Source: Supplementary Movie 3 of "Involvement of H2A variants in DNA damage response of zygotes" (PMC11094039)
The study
The authors made mice lacking the histone variant H2AX or TH2A with CRISPR-Cas9, exposed one-cell embryos (zygotes) to γ-rays in G2 phase of the first cell cycle, and tested whether either variant matters for the DNA damage response.

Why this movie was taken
It compares the first cleavage of wild-type (WT) and H2AX-deleted (XKO) zygotes, with or without low-dose irradiation. XKO zygotes come from H2AX-knockout oocytes and wild-type sperm. Live imaging was done with a CytoSMART Lux2 device, chosen to avoid disturbing culture; the view is transmitted light with no fluorescent marker. Four boxed rows, top to bottom: WT 0 Gy, XKO 0 Gy (green boxes), WT 0.5 Gy, XKO 0.5 Gy (orange boxes). Box colours mark dose only. Each row has five round compartments holding several zygotes. Printed text gives 15-minute intervals from 13 to 20 h post-insemination (HPI); there is no running clock. Scale bar 200 µm. Icons at the left are not data.

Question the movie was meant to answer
When do zygotes of each genotype and dose divide, and does timing differ between the rows?

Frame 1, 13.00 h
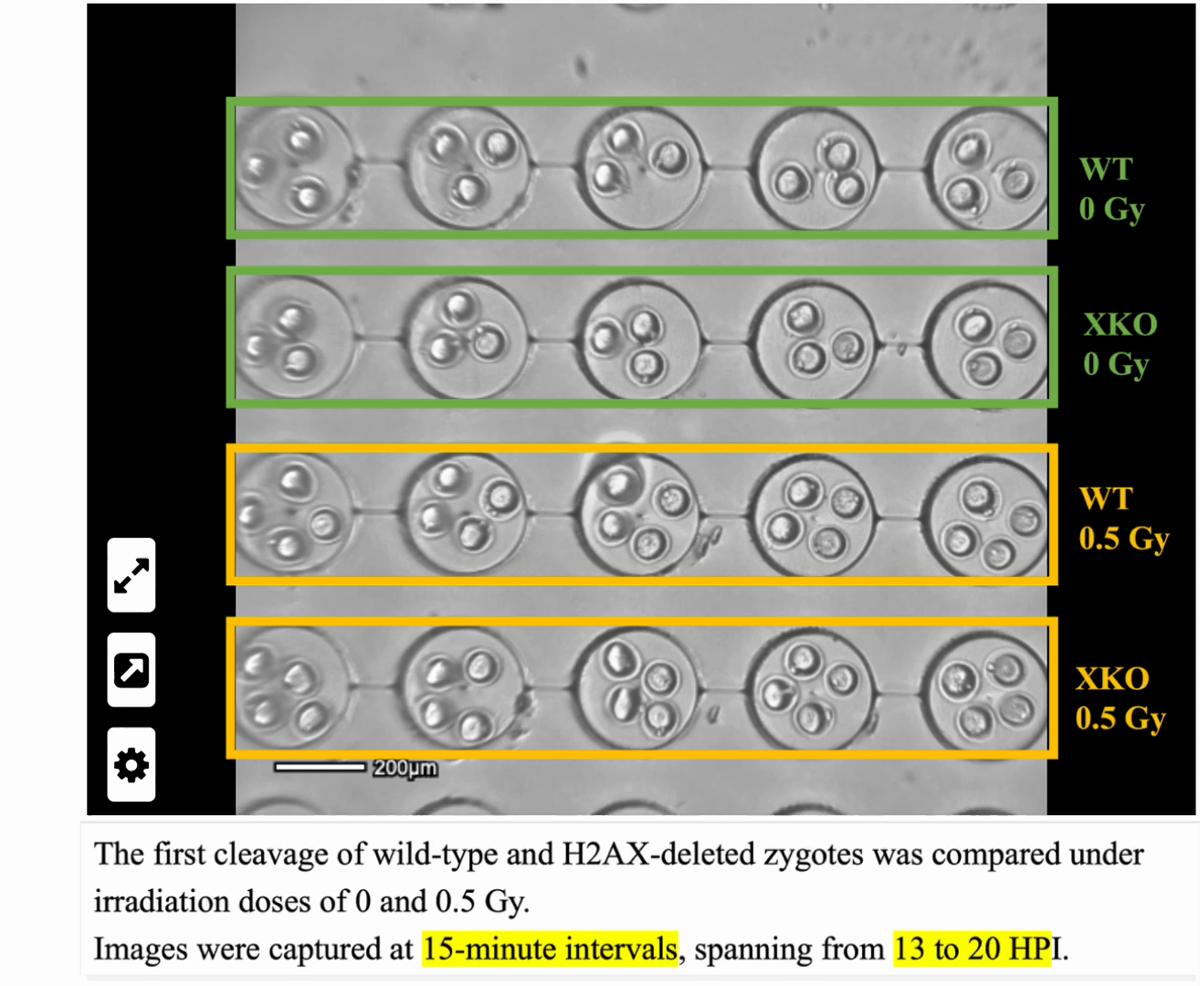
Each mouse zygote is a single large cell inside its zona pellucida, carrying separate maternal and paternal pronuclei. After DNA replication, it normally passes through G2 until cyclin B-CDK1 triggers pronuclear envelope breakdown; a spindle then gathers both parental chromosome sets, and an actomyosin furrow splits the cell into two blastomeres. The zygote runs this cycle largely on proteins and mRNAs stored in the egg, so the XKO embryos should lack the maternal H2AX supply despite their wild-type sperm genome.

In other cells, γ-rays break DNA, and ATM-family kinases phosphorylate H2AX near the breaks. This mark retains repair and signalling proteins there, while checkpoint kinases restrain CDK1 and hold the cell in G2. The experiment asks whether a low dose delays cleavage, and whether any delay needs H2AX.

At 13 HPI, the zygotes appear uncleaved in all four rows: three per compartment without irradiation and four with 0.5 Gy, each a single rounded cell with no clear furrow. They are probably in G2 or nearing mitosis, but pronuclei are not resolved well enough to stage them. The elongated look of a few irradiated XKO zygotes is probably uneven focus and shading. No genotype or dose difference is visible yet, giving a common one-cell starting point.

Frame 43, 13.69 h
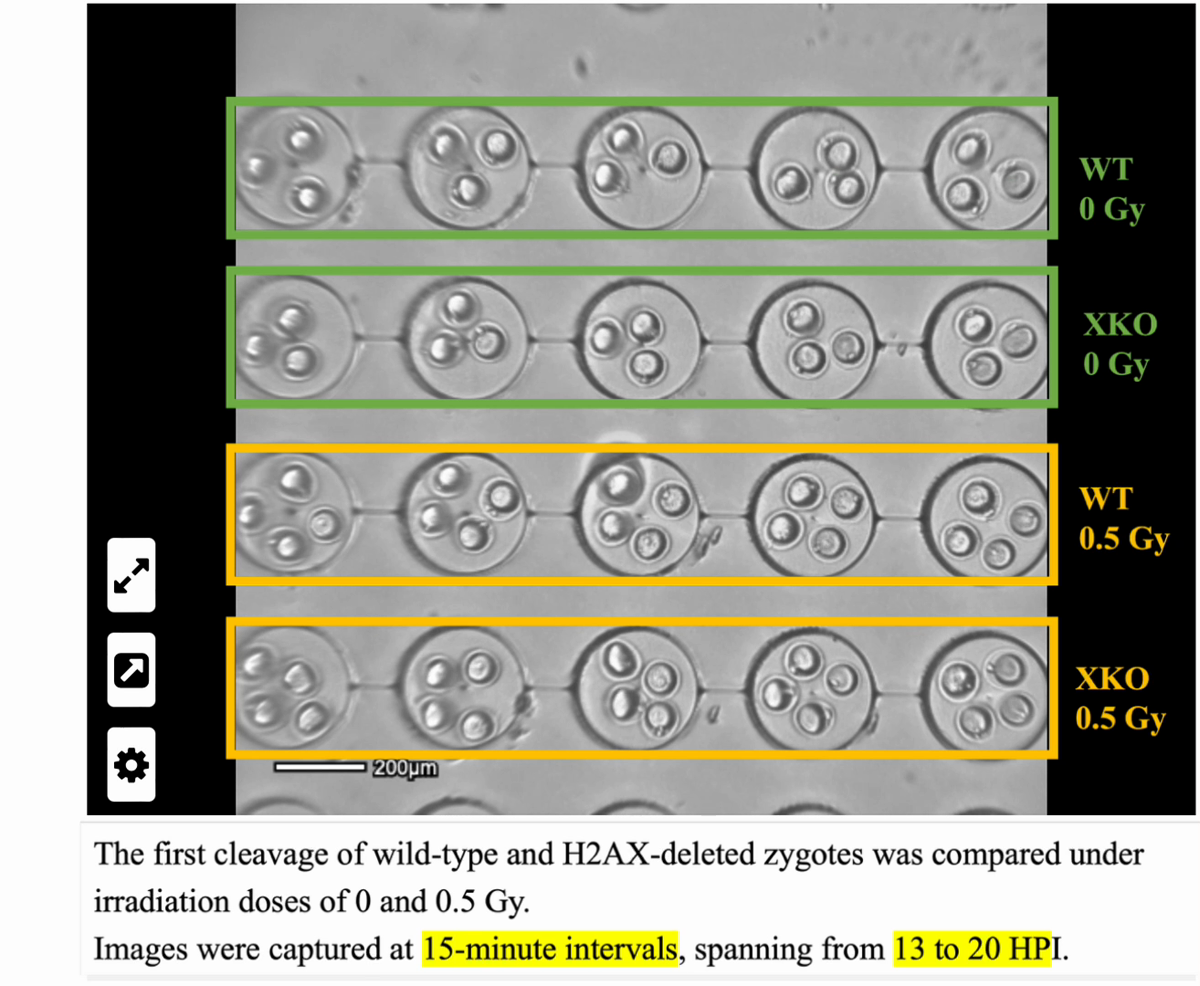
The first unirradiated zygotes are now leaving the round one-cell shape, about 40 minutes on. One unirradiated XKO zygote in the last compartment was circular in the preceding exposure and is now oval, and one unirradiated WT zygote in the fourth compartment has a newly angular, faintly notched outline. Both changes fit late anaphase: as the spindle elongates it probably stretches the cell, and the cortex begins to pinch between the separating chromosome sets. Neither cell yet has two blastomeres. The first mitosis in mouse zygotes is known to be long, 90 to 120 minutes (PMC5575289), so these two had probably entered M phase before imaging began.

The other zygotes remain single cells without a furrow, including all the irradiated ones. Since nearly all the controls are undivided too, the intact irradiated cells cannot yet be read as held by a checkpoint. Some round cells may also be in mitosis already, because early mitosis leaves the outline nearly unchanged. The elongated look of some irradiated XKO zygotes was there from the start and has not deepened into a cleft, which argues against ongoing cytokinesis.

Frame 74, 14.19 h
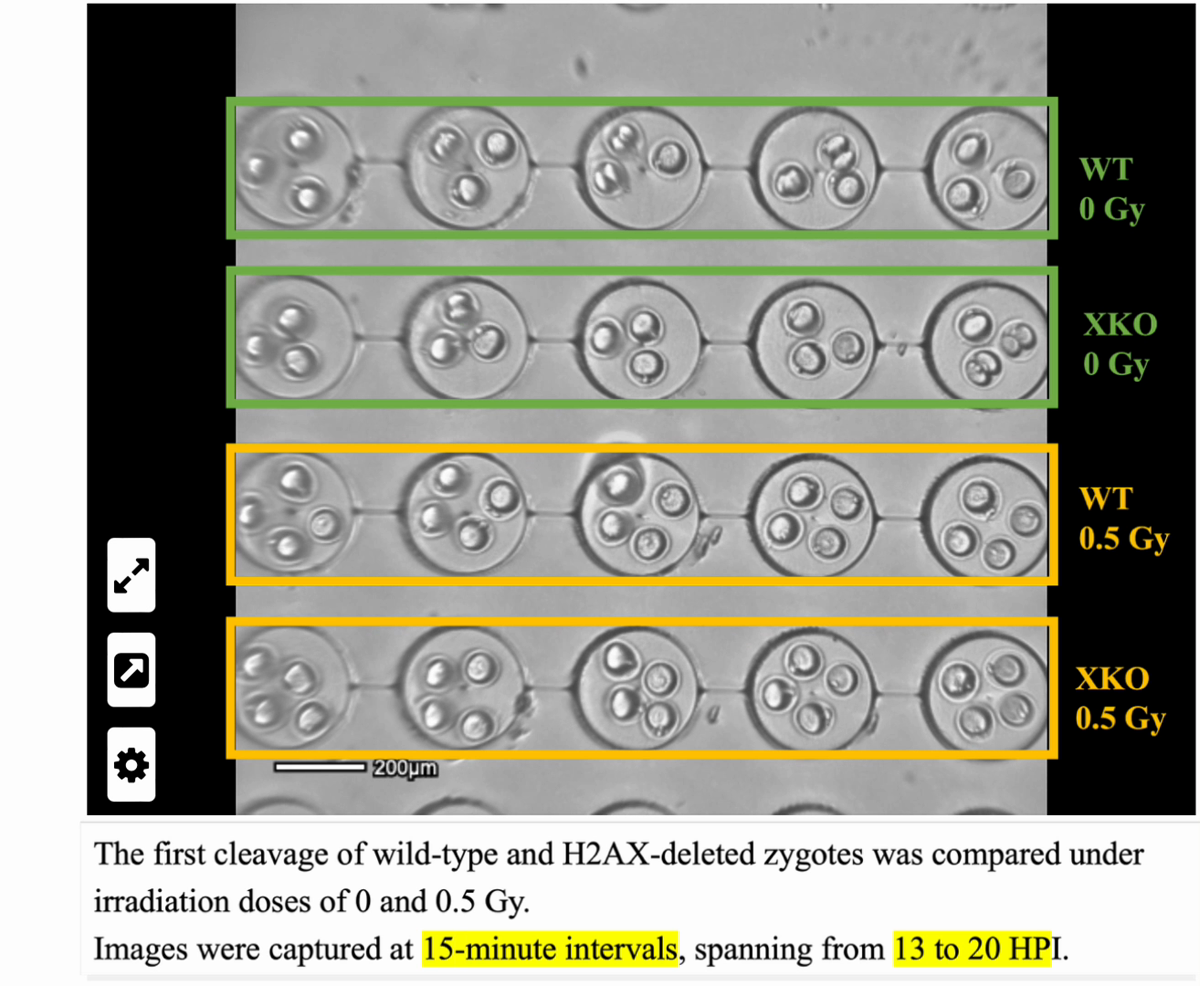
First cleavage has begun in both unirradiated groups. About five WT zygotes now have a cleft or two blastomeres inside the zona, three of them between this exposure and the one before in the second and third compartments, and three XKO zygotes have divided, two of them sharing the last compartment. The first in each group were the two that had changed shape at 13.69 h: the oval XKO zygote was two-lobed by about 13.93 h, and the angular WT zygote had a deeper cleft at the same time. The oval shape was therefore probably anaphase elongation, and about three more XKO zygotes have now lengthened in the same way.

Underneath, APC/C has probably triggered cyclin B destruction and anaphase; as CDK1 activity falls, RhoA can assemble the actomyosin ring. Cleavage is therefore possible without maternal H2AX, and the two genotypes start together, though so few divisions cannot rank them.

All irradiated zygotes still look uncleaved, including XKO. This is the first hint of a dose-dependent delay, and perhaps one that does not need H2AX, though most controls are also undivided.

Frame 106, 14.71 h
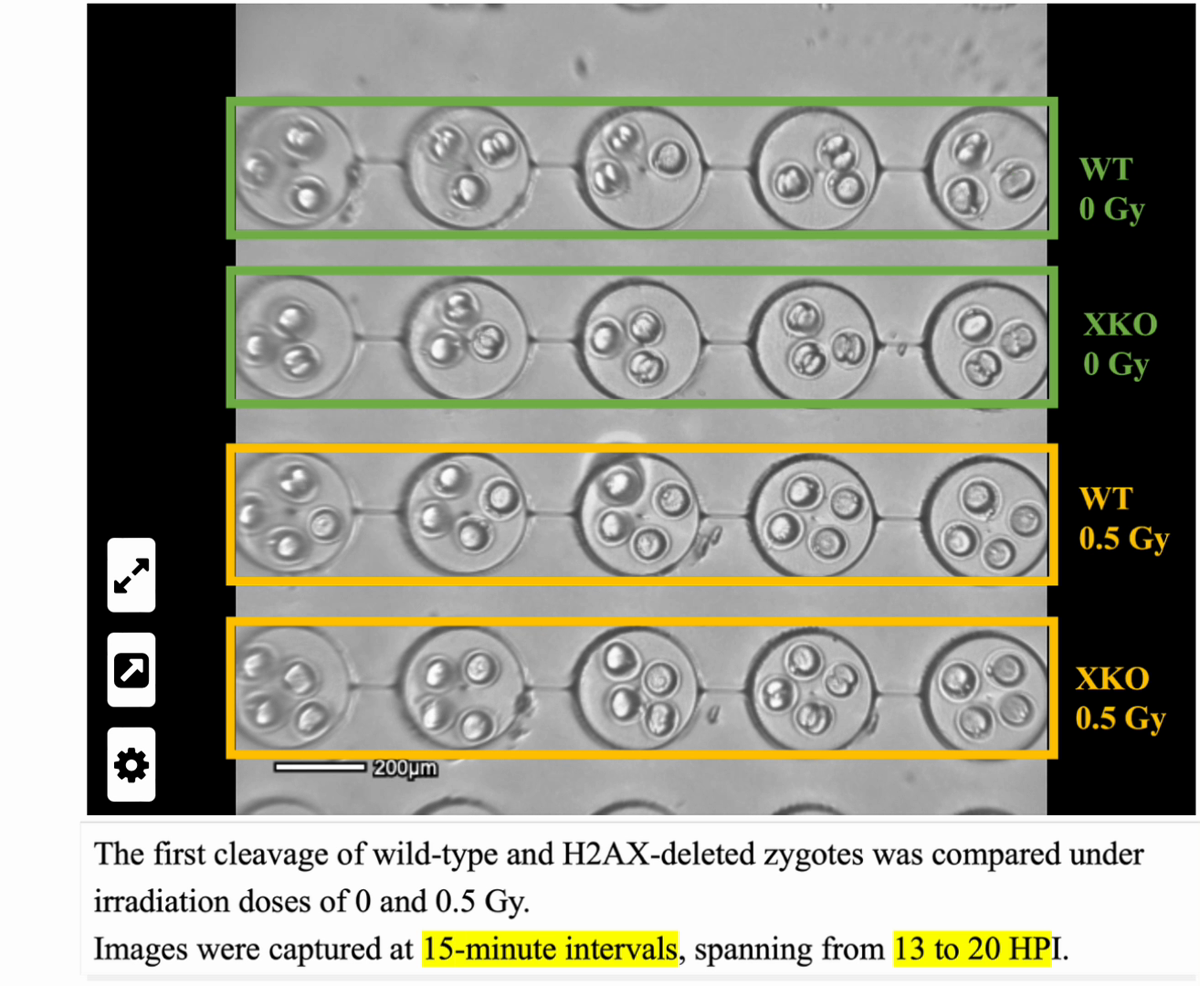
Irradiated zygotes lacking maternal H2AX are now entering cytokinesis, while nearly all irradiated WT zygotes remain single cells. One irradiated XKO zygote is two-lobed by about 14.45 h, and by 14.71 h about four are cleft, three of them sharing a compartment. Among irradiated WT, one zygote in the first compartment has just become two-lobed, so H2AX-competent cells are not all held. Both unirradiated groups keep cleaving and have reached roughly nine of 15 WT and ten of 15 XKO. Several went from round to two-lobed between successive exposures, so their furrows close within roughly 15 minutes.

Both irradiated groups therefore trail their own controls, WT more than XKO, which suggests a delay that H2AX contributes to without being its only source. In other cells, phosphorylated H2AX gathers MDC1 and helps active ATM accumulate at breaks, and losing it weakens the radiation checkpoint especially at low doses (PMC2924841). Irradiated XKO zygotes may likewise be entering mitosis with damage, though breaks are not visible here. With so few cleavages, uneven fertilisation timing or zygotes already near mitosis when irradiated could also contribute.

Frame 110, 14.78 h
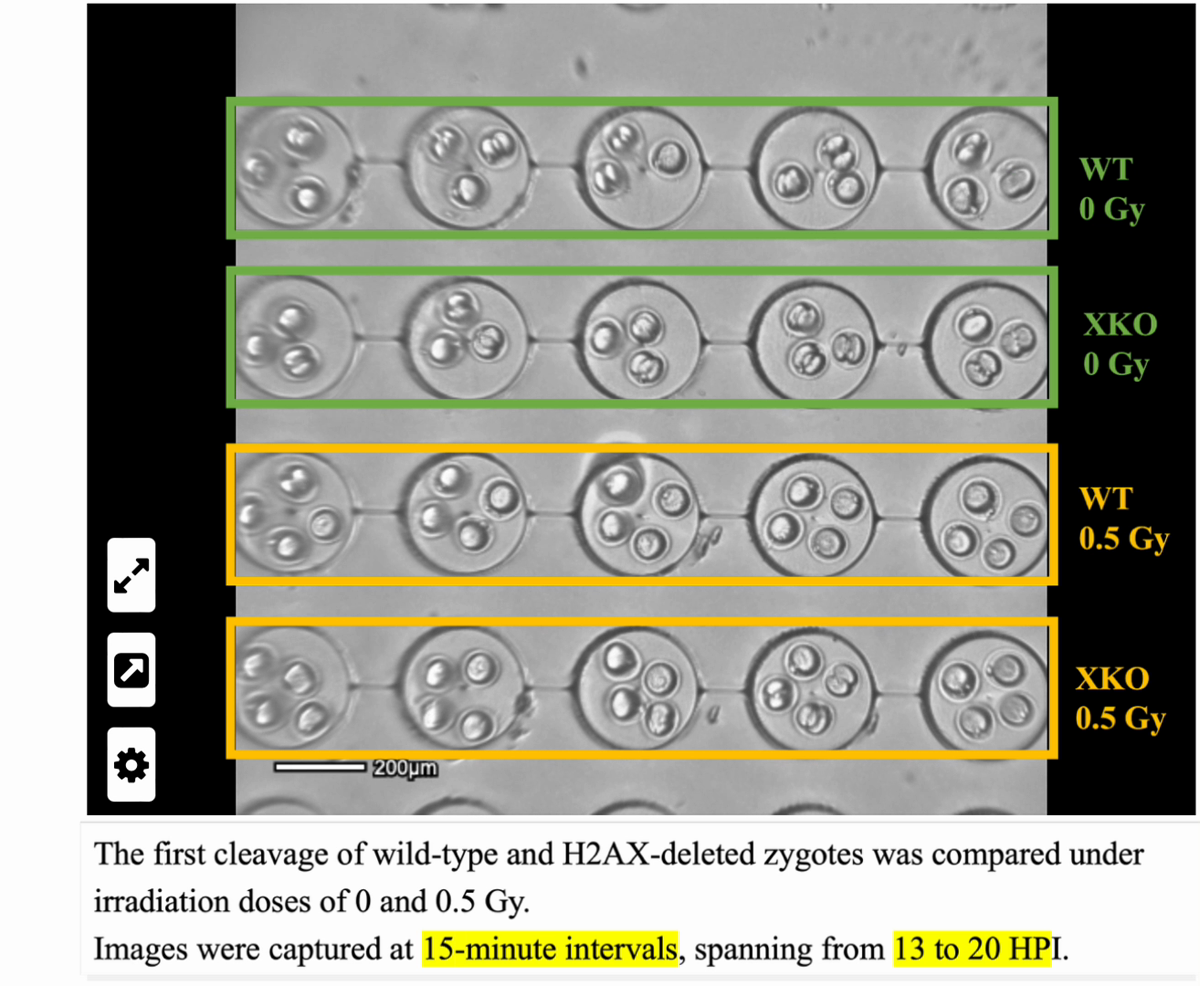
No zygote visibly advanced in this interval. The same embryos are two-lobed or cleft in both unirradiated groups and in the irradiated XKO group, and all irradiated WT zygotes but one remain single cells. Four minutes is shorter than the 15-minute sampling, and these frames repeat one exposure, so the stillness does not mean that furrows paused or that a checkpoint held.

The comparison therefore rests where it stood at 14.71 h: about four irradiated XKO zygotes in cleavage against one irradiated WT, with more than half of each unirradiated group already cleft. Inside the uncleaved cells, CDK1 activation or spindle assembly may be continuing unseen, since neither need change the outline. The next new exposure should be more telling: if more irradiated XKO zygotes cleave while irradiated WT stay whole, that would favour a G2 delay that depends on maternal H2AX, whereas a prompt wave of WT furrows would point to a small timing offset.

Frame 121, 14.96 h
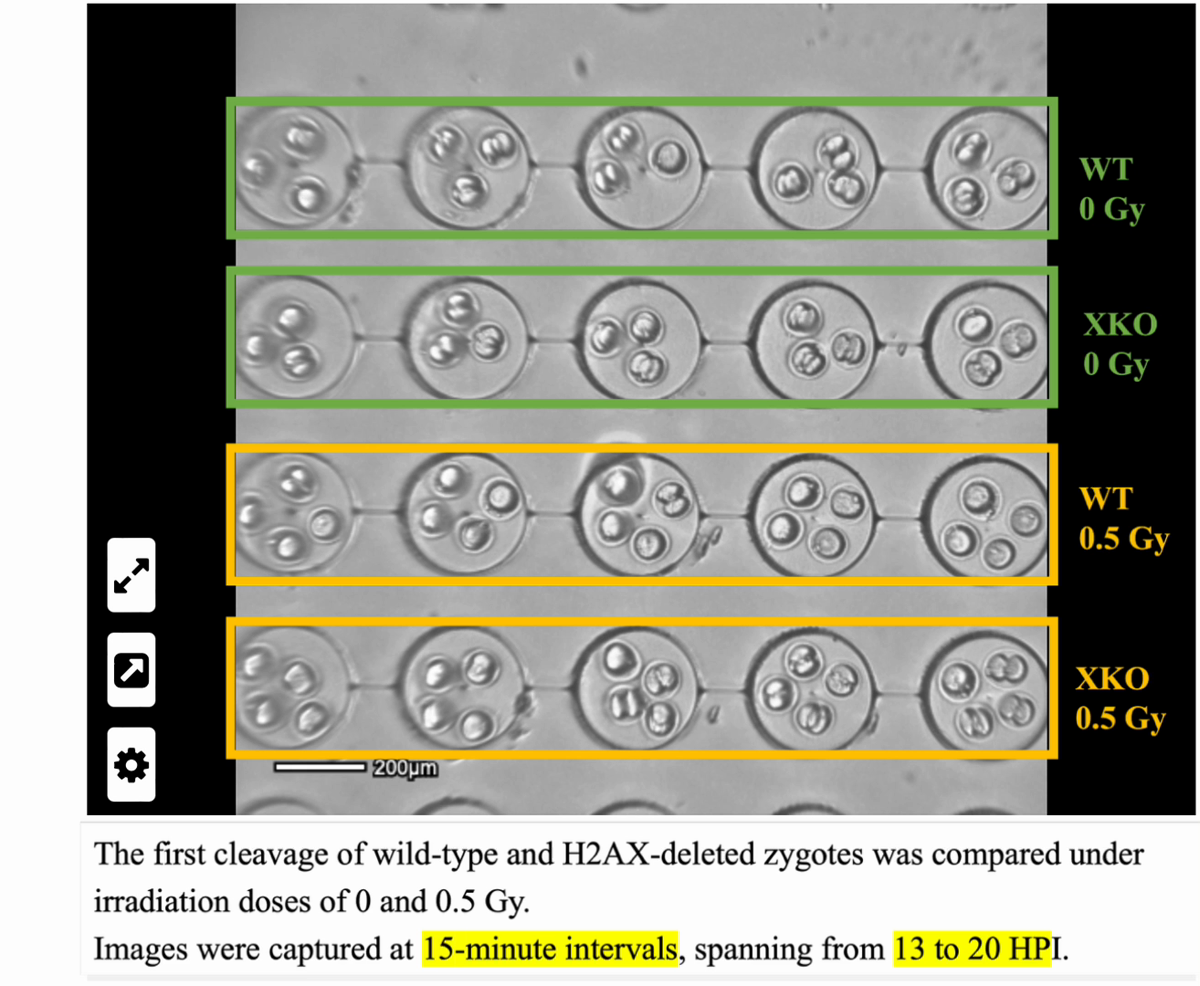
Irradiated zygotes lacking maternal H2AX are now cleaving in a wave, while most irradiated WT zygotes remain single cells. About seven more irradiated XKO zygotes became cleft or two-lobed within one 15-minute exposure step, three of them sharing the last compartment, which brings that group to roughly 11 of 20, just past half. A second irradiated WT zygote, in the third compartment, is now two-lobed, and two others are notched or elongated, probably starting to furrow. The controls are further on, at about 12 of 15 in each genotype, after about three more WT and two more XKO divisions. Irradiated XKO embryos thus lag a little, and irradiated WT lag a lot.

This strengthens the case that, in WT, H2AX-dependent signalling prolongs G2 by restraining CDK1. The restraint is not absolute: the dividing irradiated WT zygotes probably either passed the checkpoint before irradiation or recovered from it. Because pronuclear envelope breakdown is not resolved, a slower mitosis could also contribute. Whether the remaining irradiated WT zygotes are delayed or arrested depends on whether they cleave later.

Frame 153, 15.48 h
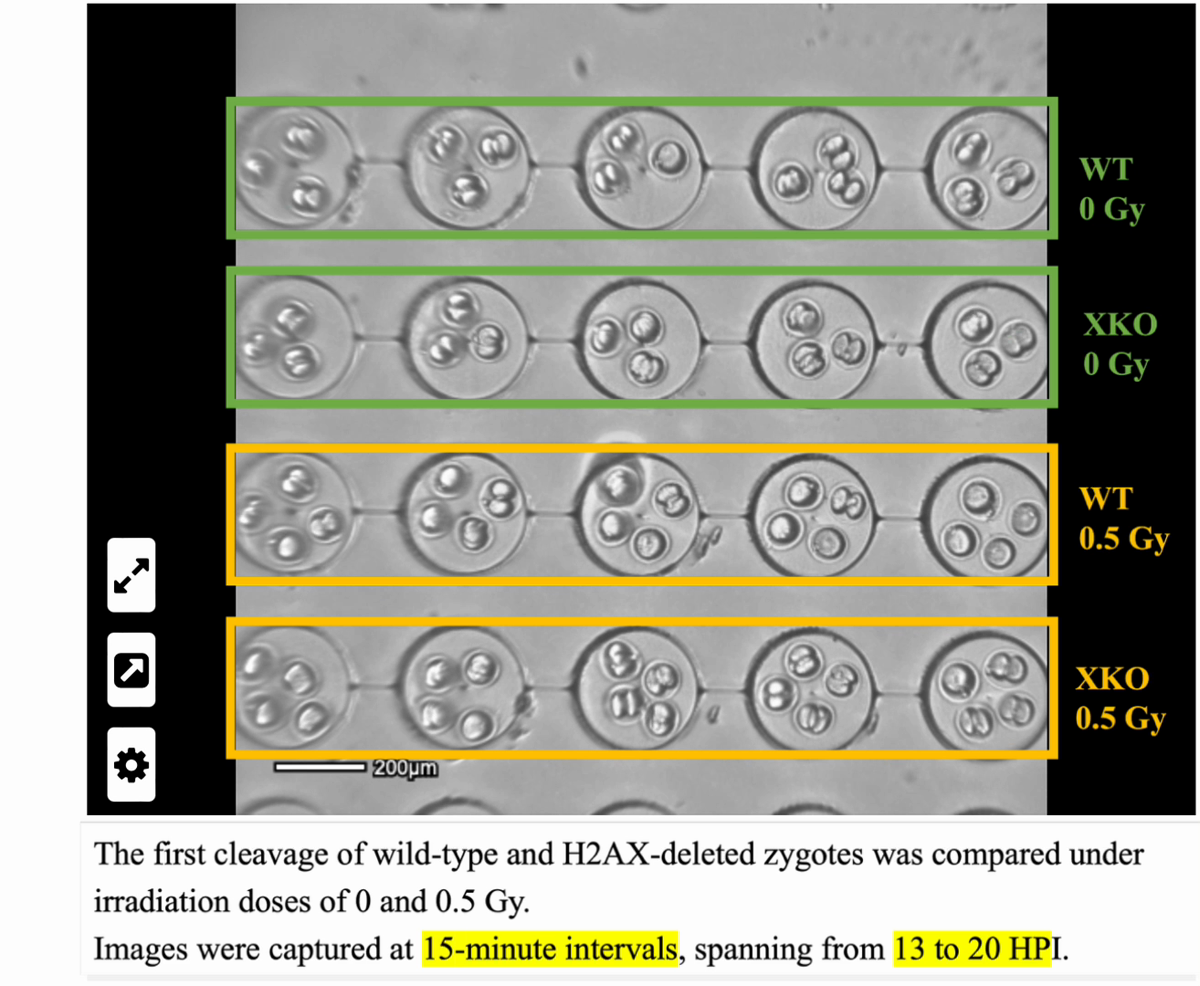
More irradiated WT zygotes are now completing first cleavage, so H2AX-competent cells can enter mitosis after 0.5 Gy, just later. About five more became cleft or two-lobed over two exposure steps, two in the first compartment and two in the second. The zygotes that had looked notched or elongated at 14.96 h are now cleft, so those shapes were probably early cytokinesis. This brings irradiated WT to roughly seven of 20, against about 14 in irradiated XKO, where about three were added. One of these XKO zygotes lengthened by 15.20 h and then pinched across its long axis, as expected when anaphase spindle elongation precedes furrowing. All the unirradiated XKO zygotes and all but one unirradiated WT have now cleaved, so the cells still whole after irradiation are late relative to both controls.

The WT catch-up favours a transient G2 delay in at least some cells over permanent arrest: as damage signalling fades, PLK1 and CDC25 probably restore CDK1 activity. It also tempers the genotype contrast, since part of it could be a modest timing offset. Most irradiated WT zygotes remain whole. None in the last compartment has a cleft, but two there have just lengthened, probably in late anaphase.

